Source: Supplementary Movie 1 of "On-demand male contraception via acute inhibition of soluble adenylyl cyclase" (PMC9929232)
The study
SAC is a bicarbonate-regulated enzyme that makes cAMP. Sperm are stored at low bicarbonate and meet about 25 mM on ejaculation. The authors test two small-molecule sAC inhibitors, TDI-10229 and TDI-11861, on mouse and human sperm.

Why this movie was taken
It is part of the in vitro tests of the inhibitors on flagellar beating. Single mouse sperm (C57BL/6J, from the cauda epididymis) are tethered to glass and filmed in dark field with a 10x objective at 37 °C, 200 frames per second. There is no fluorescent marker; the cell is bright on black. Six panels: columns are no inhibitor (left, unlabelled), 5 μM TDI-10229 (middle) and TDI-11861 (right; 100 nM in the movie description, 10 nM in the related figure legend). Top row is before and bottom row after 25 mM NaHCO3 (HCO3-). Whether top and bottom show the same cell is not stated. No clock or scale bar is visible; playback speed is not given and many frames are duplicates.

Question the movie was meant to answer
How does the flagellum beat before and after bicarbonate, with and without each inhibitor?

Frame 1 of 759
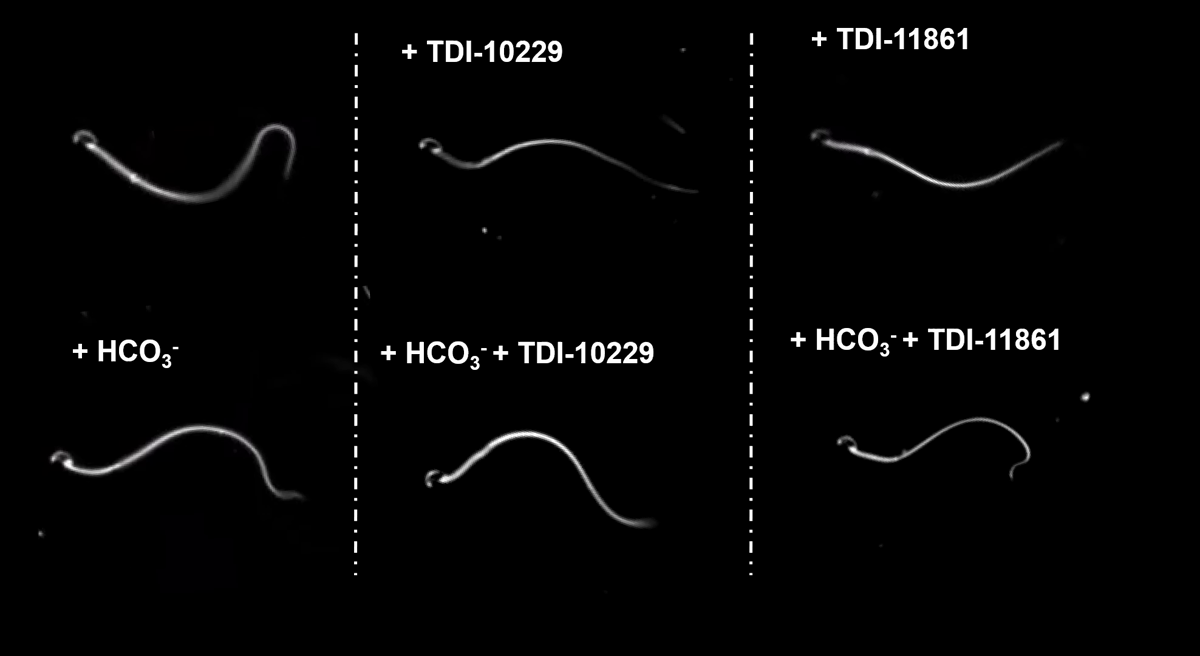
Each cell is a mouse sperm whose hooked head is tethered to glass, leaving the flagellum to beat. Inside the flagellum, dynein motors burn ATP to slide axonemal microtubule doublets; sliding that alternates between sides of the axoneme becomes bends that travel toward the tip. The mitochondria-wrapped midpiece lies behind the head, and the longer principal piece follows. A bright spot about a fifth of the way along the untreated cell's flagellum probably marks the junction between them, perhaps with a retained cytoplasmic droplet.

In other work, bicarbonate activates sAC, cAMP rises, and PKA phosphorylates flagellar proteins, making the beat faster and more symmetric (PMC2991337). The experiment asks whether blocking sAC abolishes that response and what it leaves of the basal beat. Mouse sperm that never had sAC only vibrate (PMC10160483), so a basal beat may depend on cAMP made earlier.

All six flagella are caught bent, none straight or coiled up. The untreated cell has one broad bend and a tight reverse bend near its tip; the bicarbonate cell carries alternating bends along its length, but so do inhibitor-treated cells, with and without bicarbonate. These shapes fit active bending, but one instant fixes only a phase of the cycle, so it cannot yet reveal frequency, symmetry or any drug effect.

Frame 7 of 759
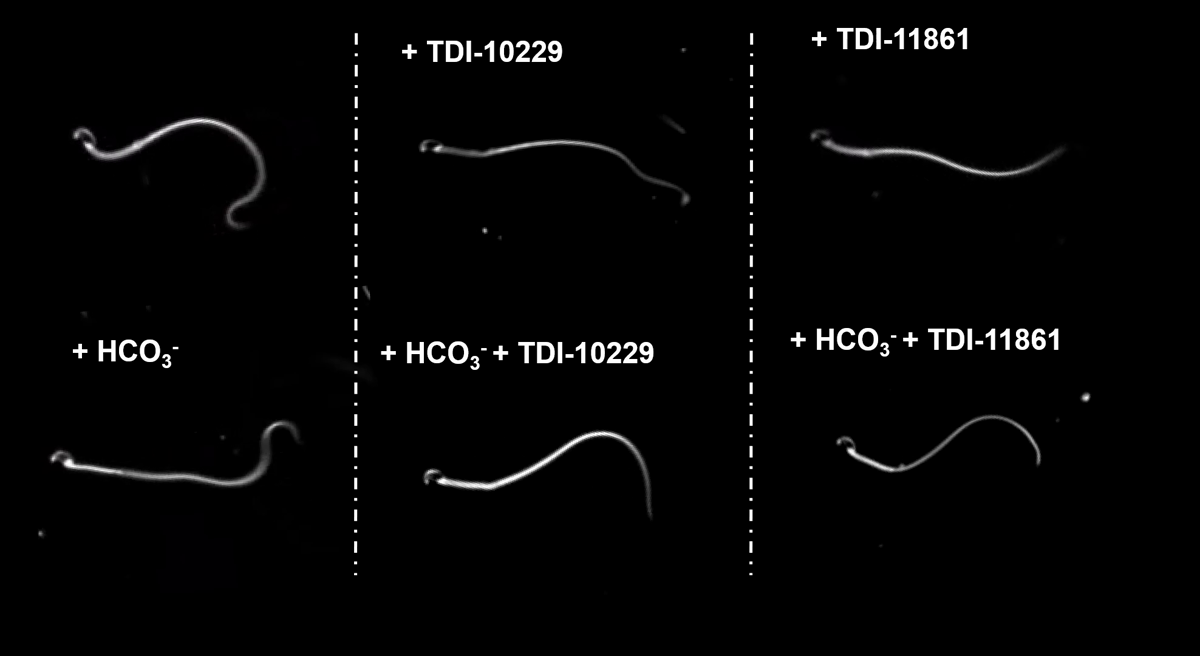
All six sperm are beating, so the axonemes keep converting dynein-driven sliding into travelling bends even where sAC is inhibited. The bends move from midpiece toward tip most clearly in the bicarbonate plus TDI-10229 cell, whose crest shifts down the principal piece, and in the TDI-11861 cell without bicarbonate, whose trough does the same. This fits a basal beat that does not wait for fresh sAC stimulation.

The untreated cell reverses its main bend to the opposite side, as expected when dynein activity switches across the axoneme. Its bright spot stays at the same place along the flagellum, supporting a fixed structure. The bicarbonate cell's mid-flagellar bend gives way to a nearly straight proximal half with a tight bend near the tip.

Both cells without inhibitor advance furthest, by step after step of bends running tipward: about two thirds of a cycle for the untreated cell and about half for the bicarbonate cell, against a third or less in those inhibited cells whose beat can be followed. Because the low-bicarbonate cell leads, this is not evidence of bicarbonate stimulation; panels may sample time differently, so frequencies cannot yet be compared.

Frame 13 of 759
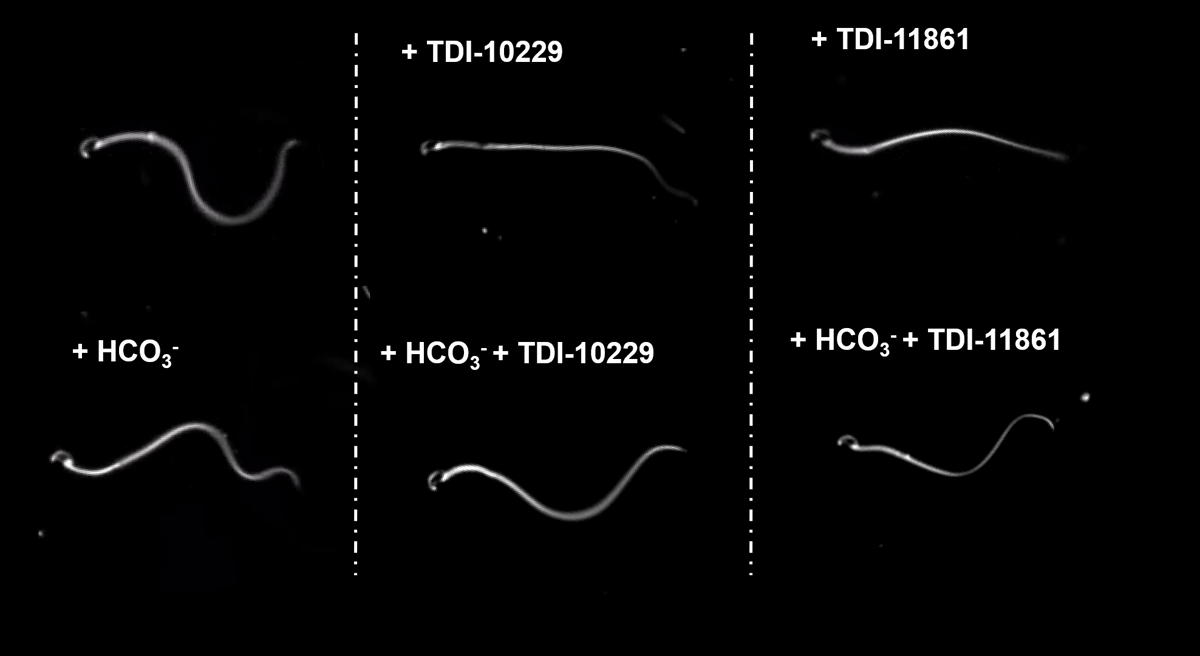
Bends start in the midpiece and travel to the tip with sAC inhibited and bicarbonate present, so dynein switching across the axoneme does not depend on freshly stimulated cAMP. In the bicarbonate plus TDI-10229 cell, the distal crest runs toward the tip, the midpiece bend becomes a mid-flagellar trough, and an opposite bend rises behind the head, about a third of a beat cycle. The bicarbonate plus TDI-11861 cell advances similarly, and without bicarbonate the TDI-11861 cell sheds its distal trough off the tip while a crest on the opposite side takes over the flagellum.

The TDI-10229 cell without bicarbonate mostly flattens its proximal flagellum while keeping the distal bend on one side.

The untreated cell passes its crest to the tip and reverses its midpiece bend; its head pivots as well, as expected when a tethered cell reacts to flagellar force. The bicarbonate cell sends a trough tipward and raises a new mid-flagellar crest, so it is back near its opening phase after about 12 movie frames. It now packs several shorter alternating bends along its length, perhaps a stimulated waveform. One cycle and unknown playback speed still leave the true frequency open.

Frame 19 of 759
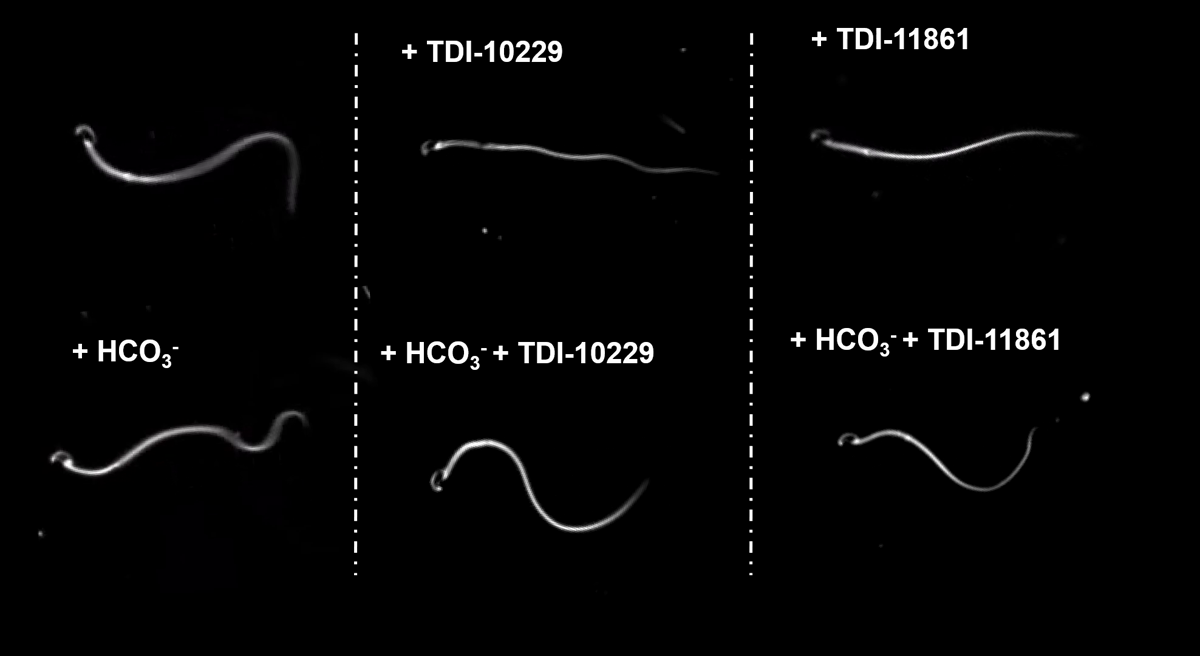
Flagella with a clear beat start new bends in the midpiece and pass them tipward. The bicarbonate cell does this with short, closely spaced bends: its mid-flagellar crest travels toward the tip while the midpiece flattens, then the midpiece bends again on the same side and a new crest follows. Its proximal half resembles its starting shape again, but the bends nearer the tip have only moved on, so it has covered roughly half to two thirds of a cycle.

Both bicarbonate-plus-inhibitor cells advance less: their proximal crest grows, their trough shifts tipward and the distal crest runs off the end. That is the direction expected if sAC inhibition blocks acceleration, but the untreated cell also covers about two thirds of a cycle as its crest runs to the tip and a new midpiece bend spreads distally, so unequal playback or cell differences remain possible.

Without bicarbonate, the TDI-11861 cell runs its crest off the tip and a trough takes over mid-flagellum. The TDI-10229 cell sheds its distal bend, leaving shallow ripples. The larger bends under the same drug with bicarbonate suggest that individual variation or out-of-plane bending contributes.

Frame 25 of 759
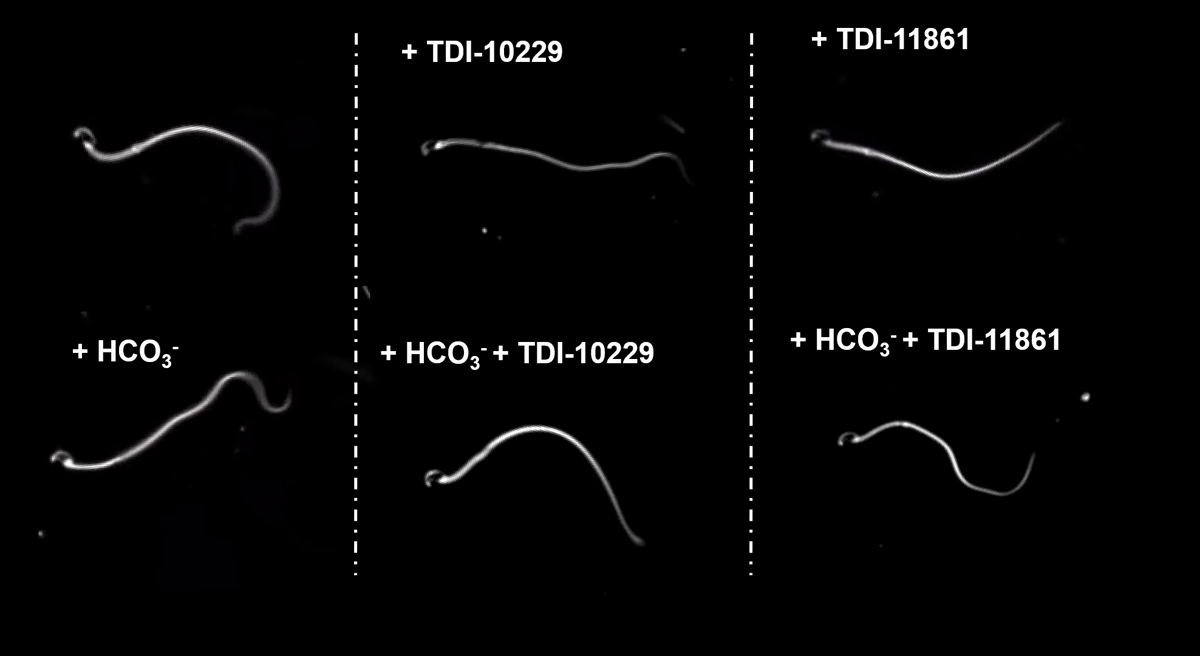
The axonemes keep launching bends in the midpiece and passing them tipward, but the cells advance by different fractions of a beat. The untreated sperm goes nearly once around: its midpiece trough runs to the tip, a crest follows it, and a new trough forms behind the head as dynein activity presumably switches sides. The inhibitor-treated cells progress less. With bicarbonate plus TDI-10229, the proximal crest reaches mid-flagellum as the trough leaves the tip; with bicarbonate plus TDI-11861, mainly the distal trough advances. The TDI-11861 cell without bicarbonate only deepens and shifts its trough.

The TDI-10229 cell without bicarbonate rebuilds distal bends from its shallow ripples, so its flattening was not arrest.

The bicarbonate cell sends another crest distally while its midpiece remains bent to one side whenever visible, giving no sign yet of a symmetric beat. Because the untreated cell also outpaces the inhibited ones, lower basal activity, individual differences or unequal sampling could explain the gap; blocked stimulation is not demonstrated.

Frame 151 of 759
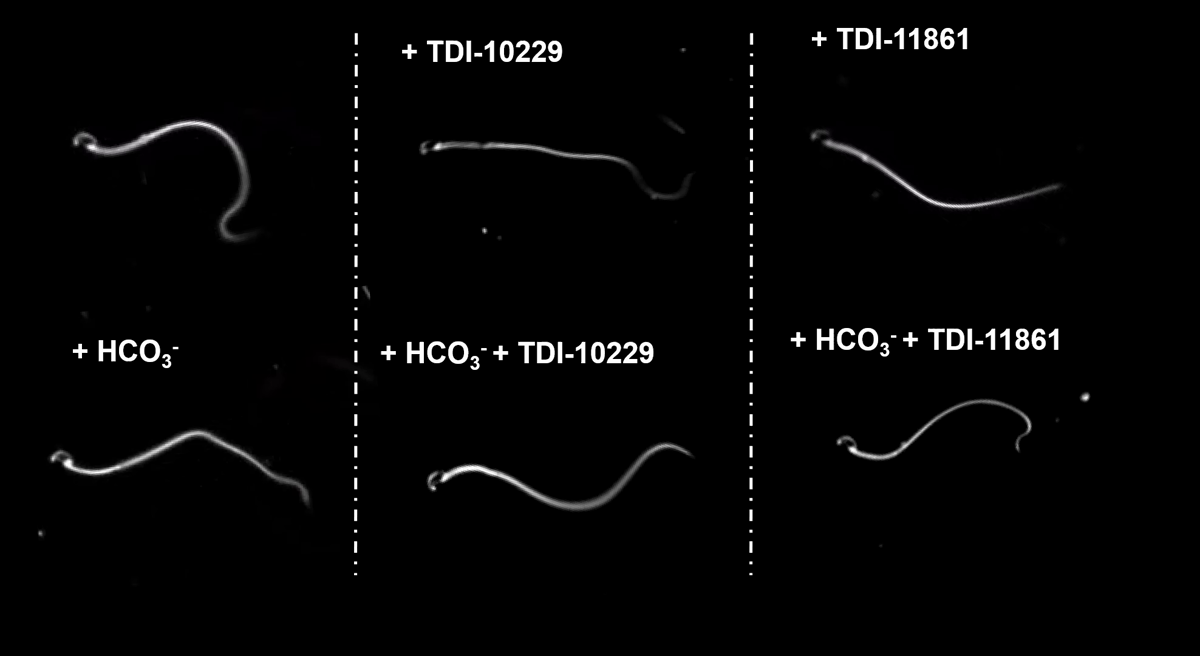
The flagella keep beating with no cell slowing to arrest, so ATP supply and dynein switching persist under sAC inhibition across this stretch. Cycles can now be followed. The bicarbonate plus TDI-10229 cell carries its proximal crest tipward, re-bends its midpiece to the opposite side and returns to a matching shape after about 23 movie frames. With bicarbonate plus TDI-11861 the beat runs the same way but takes about 33.

The bicarbonate cell repeats after about 12 to 13. Its principal piece swings clearly to both sides, carrying extra short bends toward the tip, while its midpiece stays flat or bent one way. It still differs from the smoother, longer bends of the inhibited cells. That fits blocked cAMP/PKA stimulation, but the untreated cell repeats fastest, about every 9, which bicarbonate activation would not predict. Undersampling of a faster bicarbonate beat, unequal playback or individual variation could explain this.

Without bicarbonate, the TDI-11861 cell bends mainly to one side in this stretch. The TDI-10229 cell holds its proximal flagellum in slowly changing postures while irregular small bends run to its tip, so no single beat period describes it.

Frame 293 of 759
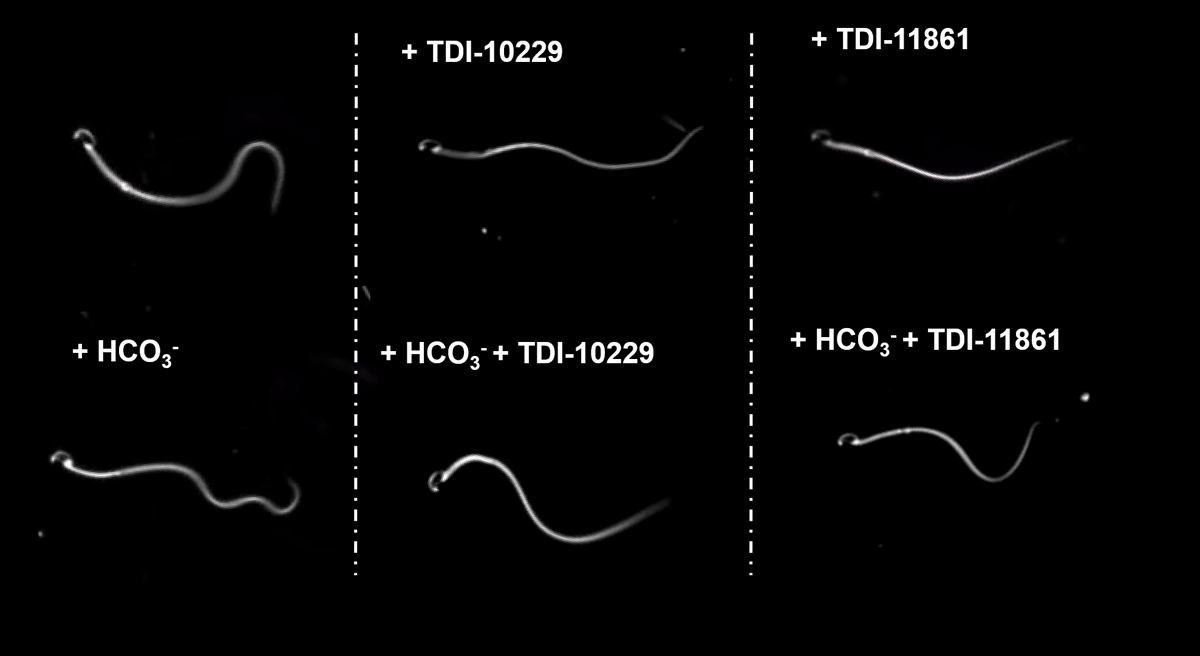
The axonemes have kept a sustained beat, with bends still running to the tip, so sAC inhibition has not exhausted the ATP supply or stopped dynein switching over this stretch. The untreated cell still repeats about every 9 movie frames, with its head pivoting each time. The bicarbonate cell still needs about 12 to 13, and its principal piece varies from beat to beat, ending here with several short bends near the tip.

With bicarbonate plus TDI-10229 the rhythm stays near 23 frames but the midpiece waveform drifts: its swing to one side shrinks to about half, while the opposite swing deepens slightly. Falling cAMP, changing calcium or slow rotation at the tether could do this. With bicarbonate plus TDI-11861 a cycle still takes about 33.

Under TDI-11861 without bicarbonate, the flagellum now swings to both sides, irregularly, about every 22 frames. The TDI-10229 cell sends larger bends down its distal half while its proximal part hardly moves, then turns its head and re-bends its midpiece, probably rolling slightly.

Bicarbonate brings no obvious acceleration under TDI-11861, as expected if cAMP/PKA signalling is blocked. The control pair shows none either, so uneven sampling or cell differences still prevent attributing this to the drug.

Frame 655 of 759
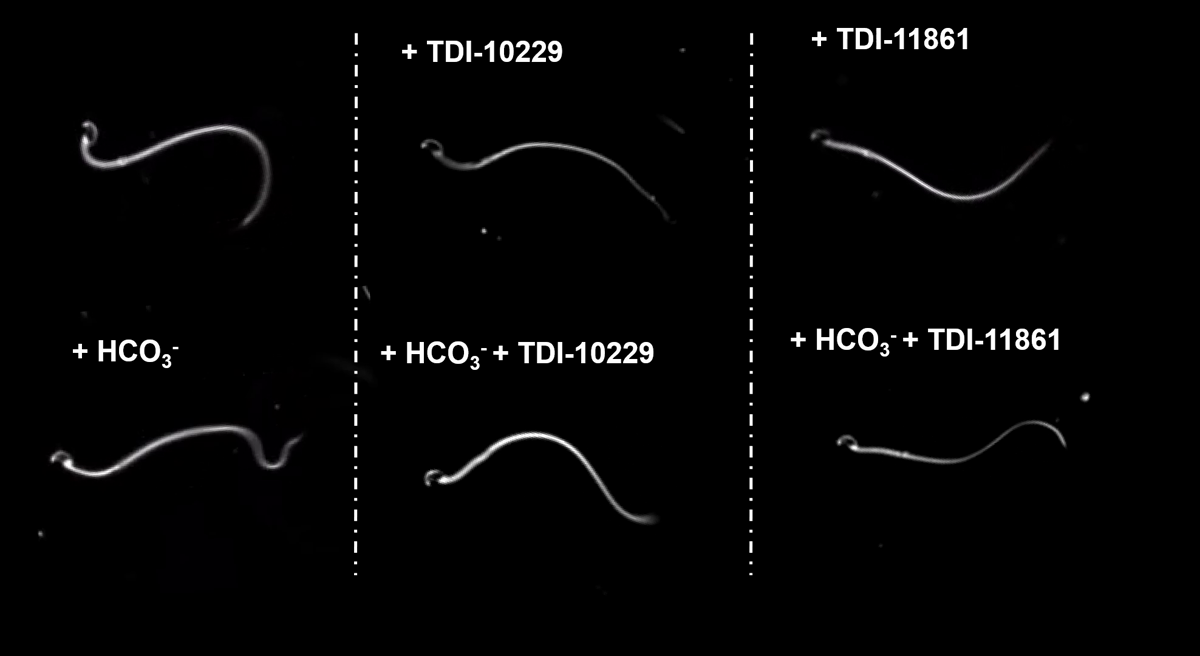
For four cells this stretch holds no new physiology. The untreated, bicarbonate, bicarbonate plus TDI-10229 and TDI-11861-only clips return to their opening shapes near frame 306 and replay the same beats; the bicarbonate plus TDI-11861 clip restarts near frame 608. Their late beats cannot show stable states, or exclude energy failure or fading dynein switching under the drugs beyond the first pass.

Before its restart, the bicarbonate plus TDI-11861 flagellum keeps bends passing from midpiece to tip once per 33 or so movie frames, for more than 17 cycles in all, with no sign of arrest. Basal switching therefore holds for the whole of this clip with sAC inhibited.

The TDI-10229 cell without bicarbonate is filmed throughout without repeating. Its midpiece alternates between straight and bent as its head turns, and near frame 655 it holds a broad arch with a brightened tip, as expected when the tip points along the line of sight. It is probably rolling or beating out of plane; free-swimming mouse sperm also roll (PMC4354980). Its shallow waves therefore need not mean weak dynein activity.

Slow beats with bicarbonate fit blocked sAC–cAMP–PKA stimulation, but the TDI-11861 cell is slow before bicarbonate too, and the controls show no speeding.

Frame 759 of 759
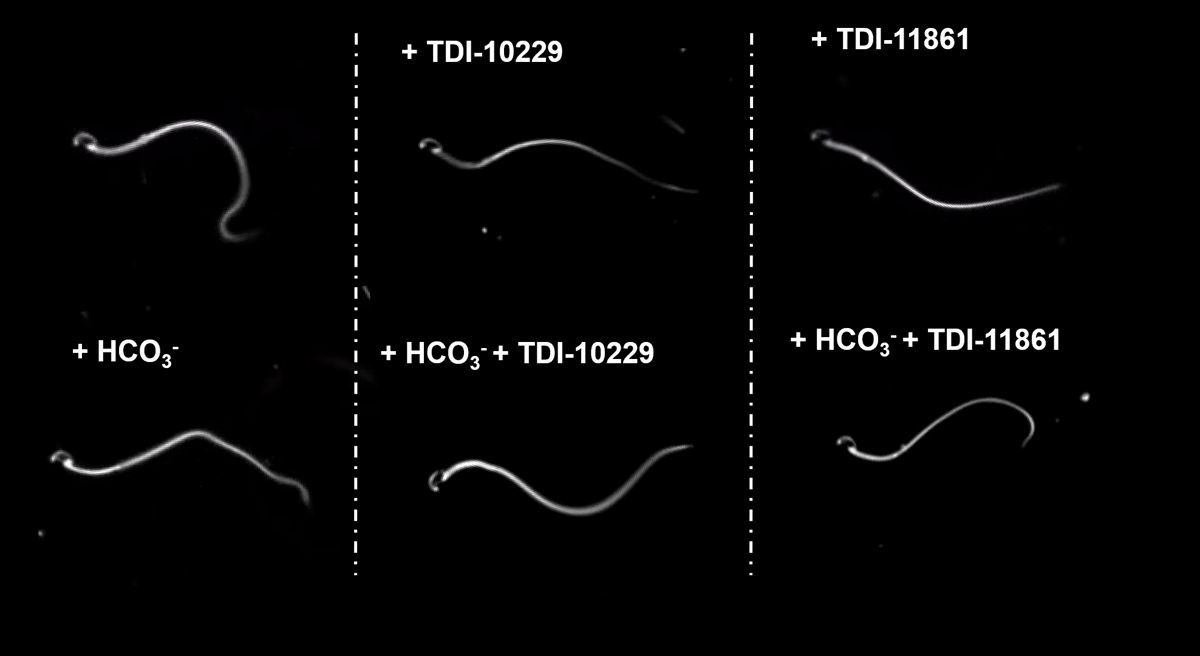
Only the TDI-10229 cell without bicarbonate shows new behaviour here; the other five are replaying earlier beats, so their activity at the end does not mean that ATP supply and dynein switching have outlasted sAC inhibition. The TDI-10229 cell does keep bending to the end of its clip. Its broad arch flattens within about 12 movie frames as the head turns, bends then run down its distal half with the tip going in and out of focus, and a proximal arch returns before the last frame restarts the clip. Slow rolling with faster, irregular distal bends explains this better than a single slow beat.

The replayed cycles are unchanged: about 9 movie frames for the untreated cell, whose midpiece bends to both sides, and 12 to 13 for the bicarbonate cell, whose midpiece flattens or bends to one side. With bicarbonate the cycle takes about 23 under TDI-10229 and 33 under TDI-11861. The TDI-11861 cell without bicarbonate flattens and re-forms its trough.

Slow beats with bicarbonate fit blocked cAMP/PKA stimulation, but without visible acceleration in the control pair, these cells cannot demonstrate it; that needs measured frequencies from many sperm.

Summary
Each tethered mouse sperm keeps its flagellum moving: dynein sliding makes bends that pass tipward. Bicarbonate normally raises cAMP through sAC, and PKA then speeds the beat; in other work, cauda sperm rise from about 2.7 to 9.1 Hz with 15 mM bicarbonate (PMC2991337). All inhibitor-treated cells here still beat, although sAC-null mouse sperm only vibrate (PMC10160483), so cAMP made earlier or incomplete block may sustain them.

The beat repeats about every 9 movie frames in the untreated cell and every 12 to 13 with bicarbonate; with bicarbonate plus inhibitor it takes about 23 (TDI-10229) and 33 (TDI-11861). Before bicarbonate, the TDI-11861 cell swings irregularly about every 22. The TDI-10229 cell has no single period: its head and midpiece turn slowly, probably by rolling, while irregular bends run to its tip.

Four clips restart near frame 306 and the bicarbonate plus TDI-11861 clip near 608; only the TDI-10229 cell without bicarbonate is filmed to the end without repeating. Replayed beats cannot show endurance. If the recordings were equally long, which is a guess, the longer clips play more slowly and their beats look slower than they were.

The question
The movie answers this partly. It shows that both inhibitors permit travelling bends, with or without bicarbonate. The bicarbonate cell carries more bends at once (about 3.3, against 2.2 untreated and 2.1 to 2.3 with bicarbonate plus inhibitor), through extra short bends in its distal half. Its main wave is not shorter: it spans about one flagellum length, as in the other regularly beating cells. The slower, simpler waves with bicarbonate plus inhibitor fit blocked cAMP/PKA stimulation.

It does not demonstrate that block. The control pair shows no acceleration, and the TDI-11861 cell looked slow before bicarbonate. There is one cell per condition, identity before and after is not stated, and real time is unknown. Measured frequencies from many sperm, followed before and after bicarbonate, are needed.

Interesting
1. In the bicarbonate plus TDI-10229 cell, the proximal swing to one side falls to about half during the clip, the opposite swing deepens slightly, and the last cycles lengthen to about 24 frames. The drift is clear, its cause is not: changing calcium, falling cAMP or slow rotation at the tether. Longer unlooped recordings with calcium or cAMP sensors could separate these.

2. The same flagellum moves unequally fast in its two directions. In tethered human sperm, a second harmonic gives the curvature such a sawtooth and turns the cell about its tether (PMC5680276). I am moderately sure of the timing but not of dynein asymmetry, since bending out of plane could mimic it. Three-dimensional tracking and curvature analysis in many cells would test it.

3. The bicarbonate cell's head and midpiece barely move while its principal piece bends both ways; the untreated head pivots. The TDI-11861 cell without bicarbonate has an equally still head, so firmer attachment is more likely than a regional effect of bicarbonate. The same sperm should be compared before and after bicarbonate, with attachment checked and free-swimming controls.

